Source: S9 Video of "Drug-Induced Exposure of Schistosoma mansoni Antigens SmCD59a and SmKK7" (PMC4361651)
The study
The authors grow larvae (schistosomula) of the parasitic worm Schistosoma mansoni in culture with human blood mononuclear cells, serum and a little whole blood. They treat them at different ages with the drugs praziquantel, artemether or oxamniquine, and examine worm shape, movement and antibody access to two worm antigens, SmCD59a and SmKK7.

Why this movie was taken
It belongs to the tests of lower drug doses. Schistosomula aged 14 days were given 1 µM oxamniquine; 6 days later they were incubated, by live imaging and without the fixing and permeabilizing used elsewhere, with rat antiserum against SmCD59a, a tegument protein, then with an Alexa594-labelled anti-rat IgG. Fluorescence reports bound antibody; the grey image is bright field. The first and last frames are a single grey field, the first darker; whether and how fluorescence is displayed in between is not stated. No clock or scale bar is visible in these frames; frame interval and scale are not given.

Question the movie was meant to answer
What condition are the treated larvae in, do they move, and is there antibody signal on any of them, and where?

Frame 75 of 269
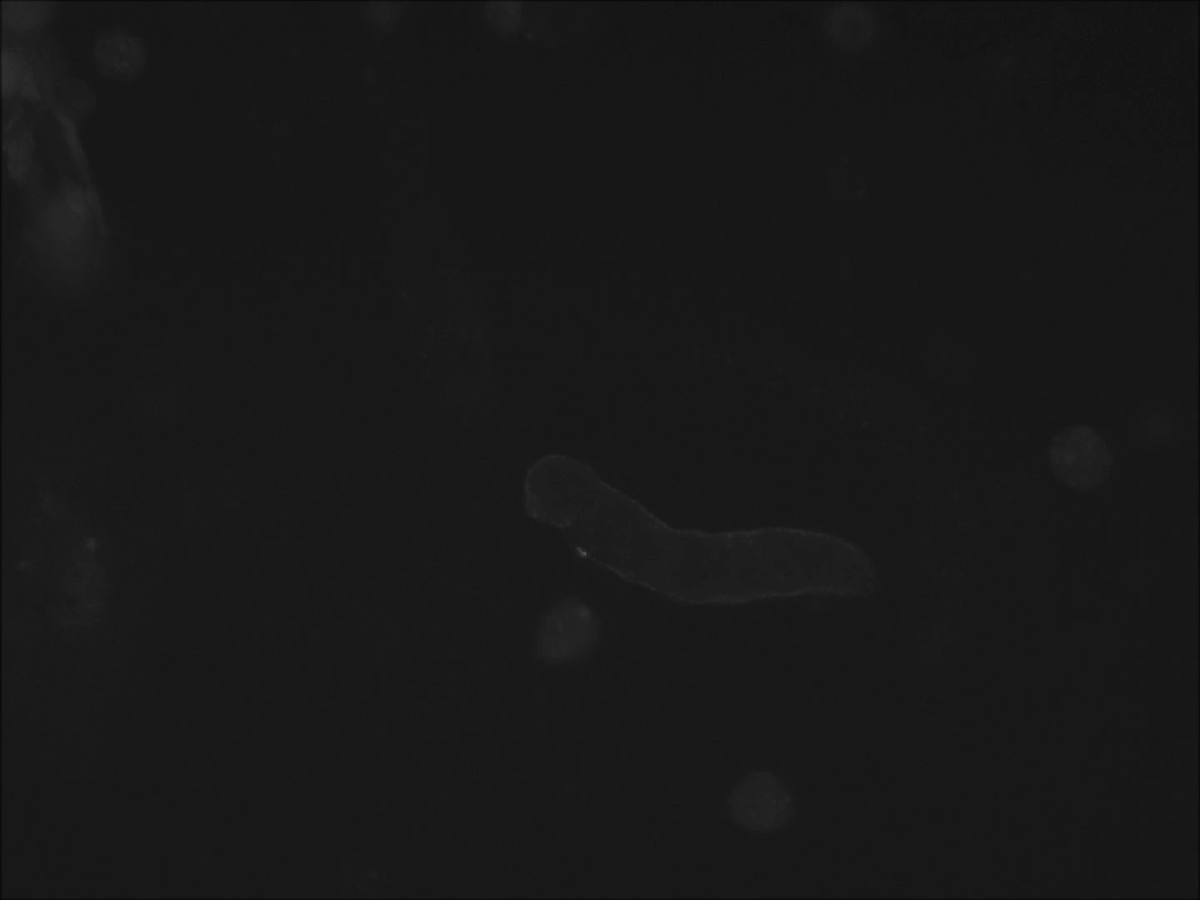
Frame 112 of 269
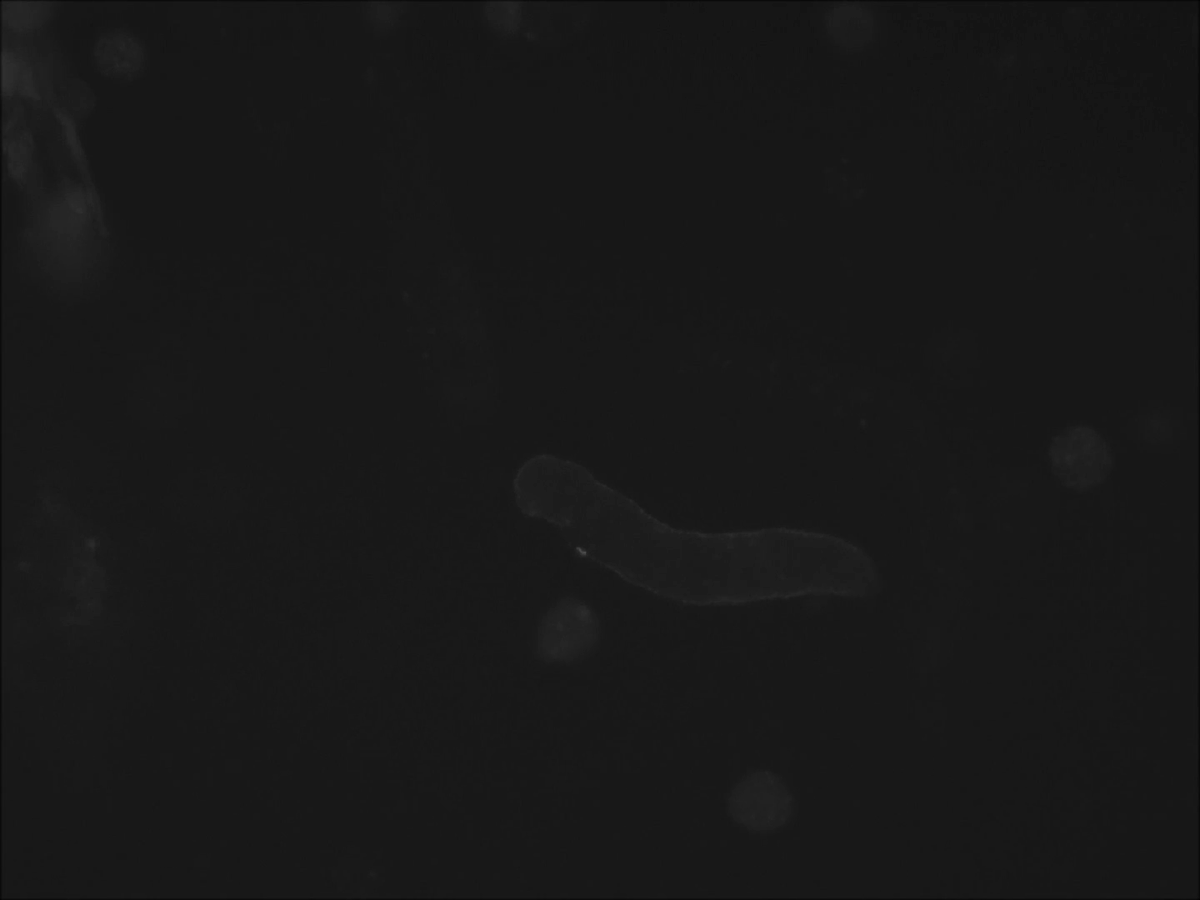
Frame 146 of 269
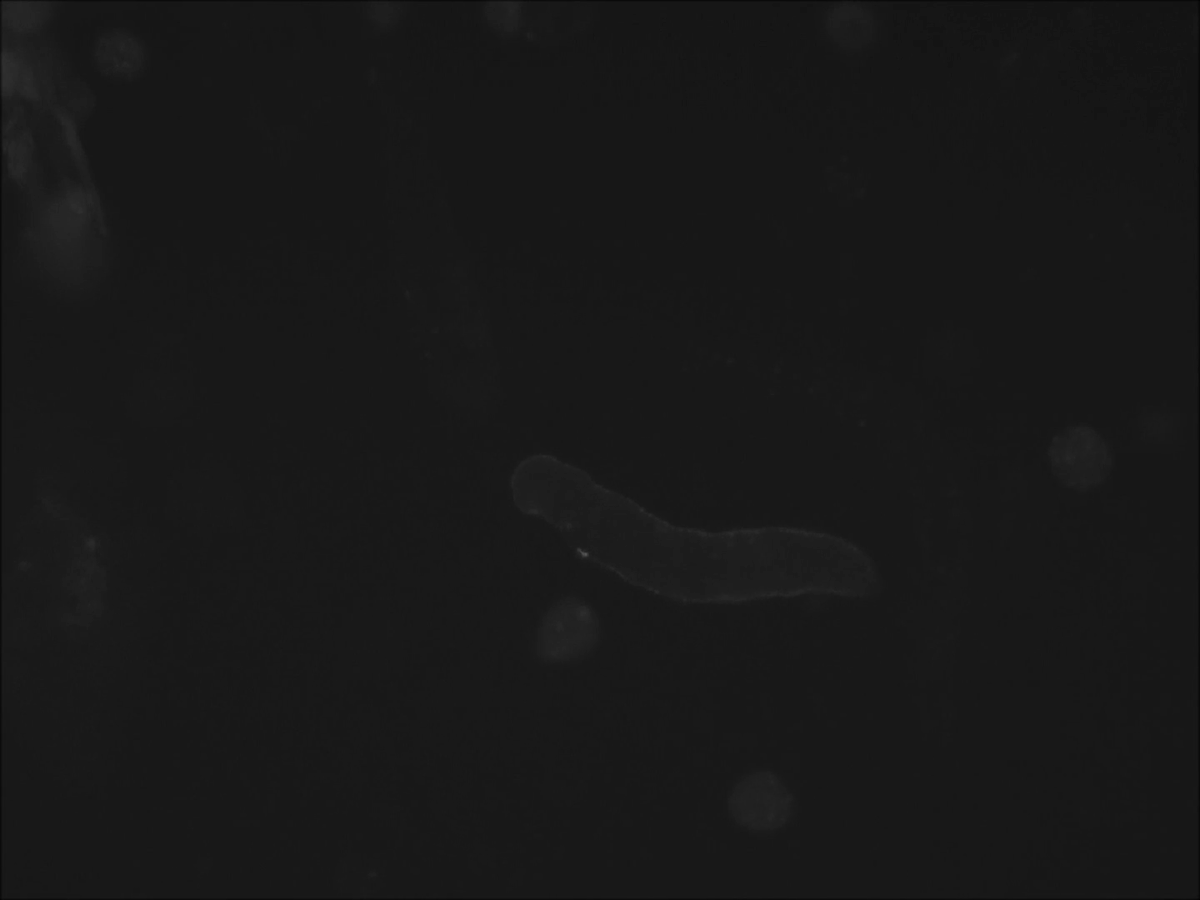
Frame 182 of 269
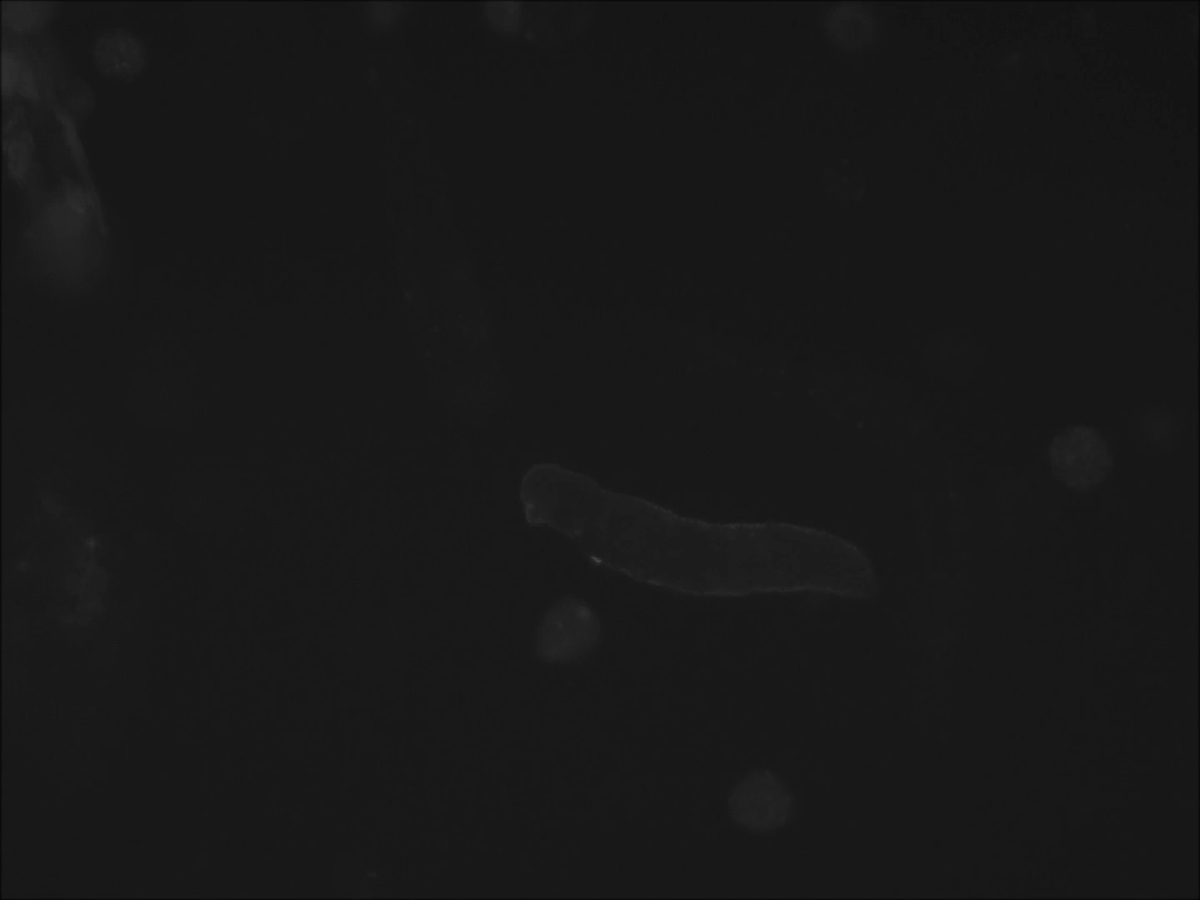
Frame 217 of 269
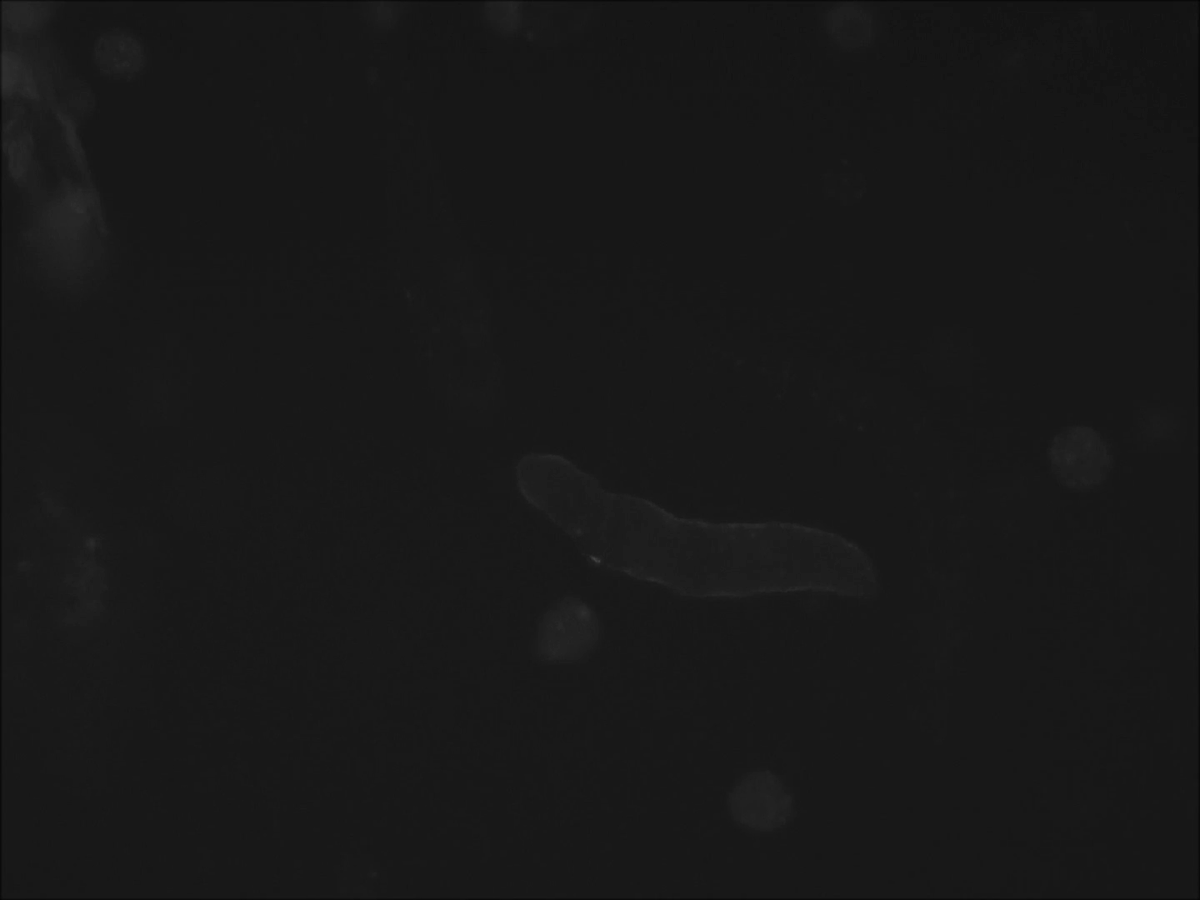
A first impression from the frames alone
Antibody reaches one larva's surface while similar, apparently intact neighbours stay almost unlabelled. Frames show a thin, uneven anti-SmCD59a rim around a dimmer interior on one slender larva. Neighbours of similar form in the same dish have only haze or scattered points, and the blood-fed pigmented larva has nothing above background. Gross shape in bright field does not predict which worm is labelled. Oxamniquine is known to need activation by a parasite sulfotransferase, so worm-to-worm differences in activation, stage, sex or membrane repair could make exposure nearly all-or-none at a low dose. That cause is a guess. A focal-plane difference or prior handling damage could also explain one labelled worm.

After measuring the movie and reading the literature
One moving drug-treated larva binds antibody; neighbours barely
After a low dose of oxamniquine, one of seven worm larvae in view, still moving, has a clear coat of antibody, while five neighbours have almost none, which fits the paper's own report that about 40% of larvae become antibody-positive at this dose, some survivors included.

No solvent, control serum, membrane dye or focus series exists for this dish, so the movie can show that larvae differ but not why.

The movie shows blood-fluke larvae six days after 1 uM oxamniquine, in bright field, then fluorescence (frames 75 to about 252), then bright field. Of seven larvae in view, one short slender larva has a continuous, uneven bright outline and a dimmer lit interior. Its rim stands 8.6 grey levels above the ground and its interior 4.8; five neighbours have interiors of 0.2 to 0.9 and no rim. They are not quite blank: they carry faint spots more densely than empty ground. The seventh, a dark, still larva at the left edge, has patchy inner signal.

Focus does not explain this: the neighbours are sharp in bright field, and blur would spread their light, not remove it. Life or death does not either. The labelled larva extends and retracts one end, and three near-background larvae move as well.

The plainest account is that a partly effective dose damages larvae to different degrees. The paper says so: about 40% positive at 1 uM, about 80% at 10 uM, 6% at 0.1 uM and about 3% in solvent, and it cites this very movie for survivors that bind antibody. One bright larva of seven fits a 40% rate, but a 3% rate would give at least one in about a fifth of such fields, so the drug effect rests on the paper's counts and not on this field.

Three cautions remain. First, larvae differ in how much SmCD59a they hold: after permeabilization a few are far brighter than others. Second, 5 of 13 host cells and the debris shine as brightly as the worm, so leaky bodies may take up antibody or glow by themselves; normal rat serum is dark on larvae after 10 uM oxamniquine, though, which speaks against this. Third, an untreated larva can be damaged and positive by accident.

The cause is untested. Recessive loss of the drug-activating enzyme exists in West African worms and the colony is Liberian, but a tenfold dose labels most larvae, which full resistance would prevent. A binary outcome among young larvae is also described for complement attack.

The observation is confirmed for this field, and mixed exposure at this dose is in the source paper. 'Nearly all-or-none' and the causes offered are guesses. Many larvae scored for intensity, with a membrane dye, normal serum and later permeabilization of the same worms to measure antigen, would decide.

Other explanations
1. Different amounts of SmCD59a per larva, rather than (or besides) different exposure. For: with fixed, permeabilized larvae Fig 5 shows strong variation, two slender 7-day larvae far brighter than their neighbours, and small slender larvae dim beside developed ones at day 14. Against: intact untreated larvae are dark whatever their content, so access is still needed; and the pigmented larva, of the kind richest in antigen in Fig 5, is dark here. As a contributing cause about 35%; as the only one about 10%.
2. Non-specific uptake or glow of a leaky worm. For: 5 of 13 host cells and debris equally bright, lit interior, ART-treated larvae glow weakly with normal serum. Against: sharp rim; normal serum dark after oxamniquine at 10 uM and no rim in S7. About 20% overlapping with the main account.
3. Handling or culture damage. For: S1 Fig, one damaged untreated larva positive; about 3% of solvent larvae positive, giving 0.19 for at least one of 7. About 10%.
4. Focal plane. For: a widefield rim needs focus. Against: the neighbours are sharp in bright field and blur-tolerant interior signal differs at least 5.6-fold. Untested by z-stack; about 3%.
5. Display scaling or bleaching: excluded by within-frame comparison and stable signal. Gut pigment could hide the centre, not the margin, of the pigmented larva.
6. Inherited lack of the drug-activating sulfotransferase. For: recessive alleles in West African worms (PMC6834289); Liberian colony. Against: about 80% positive at 10 uM. About 5% as main cause. Sex and repair: no data.

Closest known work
PMC4361651 (source, opened): same result, as percent positive larvae and labelled survivors, with this movie cited; what is left is only a per-worm intensity for one field. PMC5589257 (opened, passages): miltefosine makes the adult surface bind antibody; other drug and stage. PMC11588701 (opened, passages): newly transformed larvae meet complement with a binary outcome, killed or healthy-looking; other insult and stage. PMC6834289 (opened, passages): segregating recessive oxamniquine-resistance alleles; a possible cause, not exposure. PMC6219169 and PMC10691730 (abstract openings only): tegument damage by oxamniquine derivatives; unmasking through outer-membrane disruption.

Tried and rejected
Focus, scaling and bleaching. Death of the labelled worm. Full drug resistance as main cause. First rim masks were blurred by worm motion, so distance profiles were used; the labelled larva's mask comes from its own fluorescence and is better aligned than the neighbours' polygons, which favours its rim height, so interior contrast carries the comparison. Puncta counts went against calling the neighbours blank. The count of 1 in 7 was tested against 40% and against the solvent rate; neither is excluded. S1 and S4 do not test labelling. Searches found no closer paper.

